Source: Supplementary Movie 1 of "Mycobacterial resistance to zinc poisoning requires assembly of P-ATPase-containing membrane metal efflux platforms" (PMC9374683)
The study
Mycobacterium tuberculosis has a metal pump, CtpC, already known to be needed to survive excess zinc. It is encoded next to a small protein of unknown function, PacL1, predicted to have one transmembrane segment. The authors ask what PacL1 does and where the two proteins are in the cell, partly by expressing them in the harmless relative M. smegmatis.

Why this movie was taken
It is part of the first localisation experiments. Live M. smegmatis (per the text, the Δ2 mutant, lacking its own zinc exporter gene zitA and its own pacL1-ctpC homologues) express M. tuberculosis PacL1 fused to mTurquoise (shown in blue) together with CtpC, apparently untagged, from the zinc-inducible pacL1 promoter. The description writes this promoter as "PpacL1(TM)", which is not explained. Cells were grown in complete 7H9 medium; no zinc addition is mentioned. Single-panel widefield epifluorescence, 13 frames, 200 ms exposure, one frame every 10 s (about 2 min). No scale bar or printed clock.

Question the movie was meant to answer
Where is PacL1 in the living cell, and does its distribution change over time?

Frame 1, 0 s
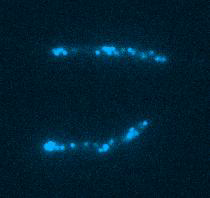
PacL1 is concentrated in discrete patches along these live M. smegmatis rods rather than spread evenly through their membranes. CtpC belongs to the P-type ATPases, pumps that in general use ATP to move ions across the plasma membrane; this one protects M. tuberculosis from excess zinc. PacL1, with one predicted transmembrane segment, probably sits in the same membrane, perhaps assisting the pump. The host lacks zitA and its own pacL1-ctpC homologues, so the introduced pair works without them. Only PacL1-mTurquoise is visible; untagged CtpC cannot be located here.

The zinc-inducible promoter is evidently active, possibly driven by zinc already in the medium. In two elongated tracks, each a cell or cells joined end to end, PacL1 forms large bright clusters and smaller, dimmer foci, separated by stretches with little signal. Some of the strongest clusters lie at track ends, probably cell poles, but others lie well along the length, so PacL1 is not purely polar. A freely mixing membrane protein would give a more continuous signal. The foci could be membrane assemblies or aggregates from overexpression, and widefield imaging of such thin rods cannot separate membrane from cytoplasm. The coming two minutes test whether these patches stay put, move or exchange protein.

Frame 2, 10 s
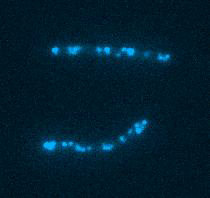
PacL1 assemblies redistribute along the cells within ten seconds, so many are mobile rather than anchored. Both tracks keep nearly the same ends and curvature and almost the same total signal, so the protein is moving inside largely stationary bacteria. In the upper track, the large central cluster gives way to two smaller foci, while a bright cluster now occupies a previously almost dark stretch near one end. In the lower track, a patch appears where only faint foci had been, yet the big cluster at one end and a smaller one near mid-length keep their places.

New synthesis and fluorophore maturation are too slow to build such patches in ten seconds, so existing PacL1 has probably moved, by clusters diffusing in the membrane, by merging and splitting, or by exchanging molecules. The sampling is too sparse to match individual foci and choose among these. This weakens the idea that all the patches are large, fixed aggregates, though mobile ones remain possible. The persistent end cluster may be held there or simply confined by the pole. Whether CtpC travels along is not visible.

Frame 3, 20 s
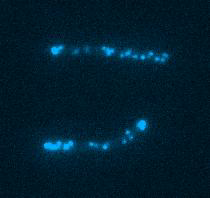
PacL1 assemblies are both gathering and dispersing, so this is reversible rearrangement rather than steady growth of aggregates. In the lower track, the three-part cluster behind the upturned tip closes up into a single compact spot at the tip and signal builds up near the opposite end, while the patch between that end and the middle vanishes. In the upper track, the large cluster that had appeared near one end by 10 s is reduced to faint foci as the end focus beside it grows, and the clusters in the other half give way to many small foci.

The large clusters are therefore probably loose groups of small, mobile PacL1 units, held by weak contacts or merely crowded below the resolution limit. Some small foci alternate between the two sides of the rod, which fits membrane placement without proving it. Poles do not reliably hold PacL1: one end of the upper track lost its compact cluster, and the lower track's upturned tip has become rich only as PacL1 moved up from just behind it. Only the opposite lower end has held a large cluster from the start.

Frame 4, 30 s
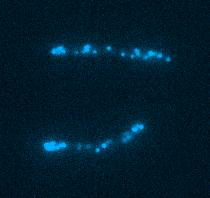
PacL1 keeps regrouping over short distances, and the compact assemblies it forms do not last. In the lower track, the single tight spot at the upturned end has opened into a two-lobed cluster, with a hazier patch just behind it where separate foci had been. At the other end, two neighbouring clusters have drawn together into one. In the upper track, the central cluster leaves only a small focus, while a bright cluster appears a couple of rod widths away, toward the rich end. It may have drifted there, or PacL1 may have gathered from nearby foci.

Swaps between adjacent regions fit diffusion of small units, with no consistent direction to suggest active transport. The haze could be units moving during the exposure or lying out of focus. Three of the four track ends stay rich while their clusters change shape, so PacL1 is probably retained or crowded there without being locked in place.

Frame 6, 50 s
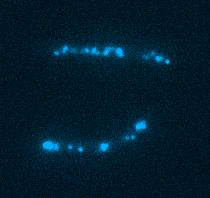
PacL1 keeps regrouping, but some assemblies last longer than others. In the upper track, the bright cluster at one end breaks into several foci by 40 s and only two small ones by 50 s, while large clusters form near mid-length. At the other end, PacL1 gathers into one compact spot and then spreads into several foci again. In the lower track, a chain of small mid-length foci has condensed into one cluster that stays in place from 40 to 50 s, and PacL1 behind the upturned end has mostly collected at the tip.

The nearly empty stretch in the upper track also shifts, so it is unlikely to be a fixed zone that excludes PacL1. The lower track differs: the stretch between its mid-length cluster and the upturned arm has been poor in PacL1 in every frame so far. Small units probably diffuse, meet and separate, with contacts of variable lifetime. The 30 s suggestion of retention at three ends needs narrowing: only the lower track's ends are still rich, and the upturned one only since 10 s. Mid-length persistence shows that a pole is not required to hold a cluster for ten seconds.

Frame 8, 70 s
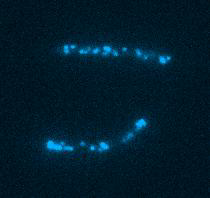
PacL1 keeps exchanging between clusters and small foci, with some places refilling after they partly empty. In the lower track, the mid-length cluster that had held from 40 to 50 s shrinks at 60 s as a second focus appears beside it, then is bright again at the same place by 70 s. Behind the upturned end, two faint foci give way to a compact cluster at 60 s, which spreads into a dim patch by 70 s while the tip stays rich.

In the upper track, the mid-length clusters break into scattered foci, PacL1 enters the formerly dark stretch, and one end gathers a compact spot. PacL1 also draws back from the opposite tip by 60 s, again showing that poles do not always retain it.

The refilled mid-length site is probably a favoured membrane region rather than chance regrouping, because it has been at or above its track's average in every frame so far. The upper track has such a site too, almost exactly halfway along, which has been dimmer than average only at 30 s. A septum or a junction between two cells could lie there, which this fluorescence alone cannot show. The molecules at these sites still come and go, so the reversals favour loose, mobile assemblies over fixed aggregates.

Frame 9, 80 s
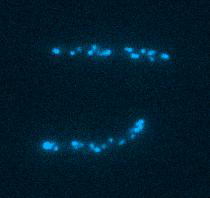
PacL1 moves back into a pole it had left: the upper track's tip, vacant at 60 and 70 s, now holds a compact spot. The withdrawal was therefore movement of protein, not shortening of the cell, and probably neither occupancy nor absence at that pole is stable.

In the lower track, the mid-length cluster that had refilled by 70 s has come apart, leaving a dim focus with others on either side, so the site falls below average for the first time. If it is a favoured region, its hold is weak. Two small foci now lie in the formerly dark stretch toward the upturned end, so PacL1 can enter it, though the stretch is still poorer than the rest of the rod. PacL1 at the opposite end tightens into a compact cluster as another forms further along, perhaps from the same pool, while the upturned tip spreads into several lobes.

Both lower ends stay rich even as their clusters change shape, so retention there remains possible. Foci staggered across the upper rod again fit membrane placement.

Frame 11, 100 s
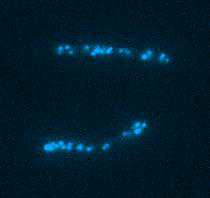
PacL1 goes through a full cycle of gathering and dispersal within twenty seconds. In the upper track, several mid-length foci give way to one large, bright cluster by 90 s, at the same halfway site that has been rich for most of the movie. By 100 s that region holds a row of smaller foci, with two dim ones in the stretch that was dark at 80 s. A fixed aggregate should not open up this way, so the big clusters are probably small PacL1 units that come close or bind weakly and then drift apart. The site lasts longer than any one cluster in it.

In the lower track, the second cluster grows by 90 s and is gone by 100 s, when a chain of foci fills the gap between it and the nearby end. The stretch before the upturned end empties again after its brief occupation at 80 s, so this zone probably disfavours PacL1 without barring it, perhaps because of a cell junction or a local difference in the membrane. The upturned tip condenses, then separates into three foci around a dimmer centre, as peripheral membrane placement could produce. Both lower ends stay rich, still compatible with weak retention.

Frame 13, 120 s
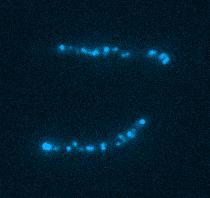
PacL1 is still regrouping when the movie ends, with no sign of settling into a fixed pattern. In the lower track, the chain near one end resolves by 110 s into a compact end cluster and a separate cluster beyond a gap. The second cluster then gives way to small staggered foci, while the end cluster persists.

PacL1 also spreads back from the upturned tip, leaving one small focus there and more PacL1 behind it, much as at 0 s. The sparse stretch before this arm partly fills but stays below the rod's average. Retention at both lower ends is therefore now likely for only one, where extra protein, confinement or weak binding could explain the persistence. In the upper track, one tip dims and then regains a focus, the opposite tip gains a lobed cluster by 110 s, and a new gap opens inward of it. The mid-length sites in both rods are again above average.

Over two minutes, PacL1 thus behaves as mobile, patchy assemblies, probably in the membrane, that exchange through a few longer-lasting rich and poor regions. Whether CtpC shares them, or zinc alters them, remains untested here.

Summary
PacL1 forms patchy, mobile assemblies, probably in the plasma membrane, where it may assist CtpC, a P-type ATPase that protects against excess zinc. At 0 s, PacL1-mTurquoise occupies large clusters and small foci at the ends and along the length of two rod-shaped tracks. Within 10 s the pattern rearranges while the bacteria stay nearly still and their total signal hardly changes, too fast for new synthesis to explain.

PacL1 then gathers and disperses repeatedly. In the lower track it condenses at the upturned tip by 20 s, remains rich there at 50 s, spreads into lobes by 80 s and leaves mainly a small focus by 120 s, as at 0 s. Large clusters open into small foci and re-form, which fits small units that diffuse, meet and separate better than fixed aggregates. Beneath this turnover some regions last. One lower-track end stays rich throughout, a site halfway along the upper track is rich in 12 of 13 frames, and one stretch of the lower track stays sparse. Signal falls by about a fifth over two minutes, consistent with mild bleaching, which cannot explain foci appearing in new places.

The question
The movie answers the question largely. PacL1 lies in discrete patches, both at poles and along the rods (0 s), and its distribution clearly changes: compare 0 with 20 s, 50 with 80 s, and 80 with 120 s. It shows no progression toward a stable final pattern. In the study's companion movie of tagged Rv1488, a flotillin-like membrane protein, the pattern is better preserved from one frame to the next, so fast rearrangement is probably not shared by every patchy membrane protein; exposure and label differ.

Membrane placement is likely from the predicted transmembrane segment and the foci on alternating sides of the rod (20 and 80 s), but widefield imaging does not prove it. Ten-second sampling cannot follow individual foci or separate drifting from exchange. CtpC is unseen in this movie, and the effects of zinc or expression level are untested.

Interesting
First, one lower-track end keeps a bright cluster from 0 to 120 s while other ends fill and empty. This could reflect weak polar binding, confinement or simply more protein. For the related PacL2-CtpG pair, large immobile clusters, often at poles, coexist with small mobile ones, and the immobile ones may be non-functional [PMC13043812]. I am confident of the persistence, but not of its cause, and it is one end. FRAP with polar and cell-age markers across many cells would test it.

Second, large clusters open into smaller foci and re-form, most clearly from 80 to 100 s. PacL1 units may associate reversibly, or crowd below the resolution limit. I am fairly confident of the regrouping, less of binding. Faster single-particle tracking, at low expression and with mutants lacking possible contact sites, would distinguish these.

Third, PacL1 returns to the same mid-length sites: in the upper track it is below average there only at 30 s, and in the lower track the site is rich at 40, 50 and 70 s, poor from 80 to 110 s and rich again at 120 s. The lower stretch just beyond that site averages about half the signal of the surrounding interior and fills only partly at 80 and 120 s, whereas the upper track's gaps do shift. These places recur more than chance placement predicts, so weakly favoured and disfavoured regions are likely, perhaps a septum, a junction between cells or a membrane domain. I am fairly confident of the recurrence, but not of the cause, with only two tracks. Imaging PacL1 with septum and membrane-domain markers would test this.

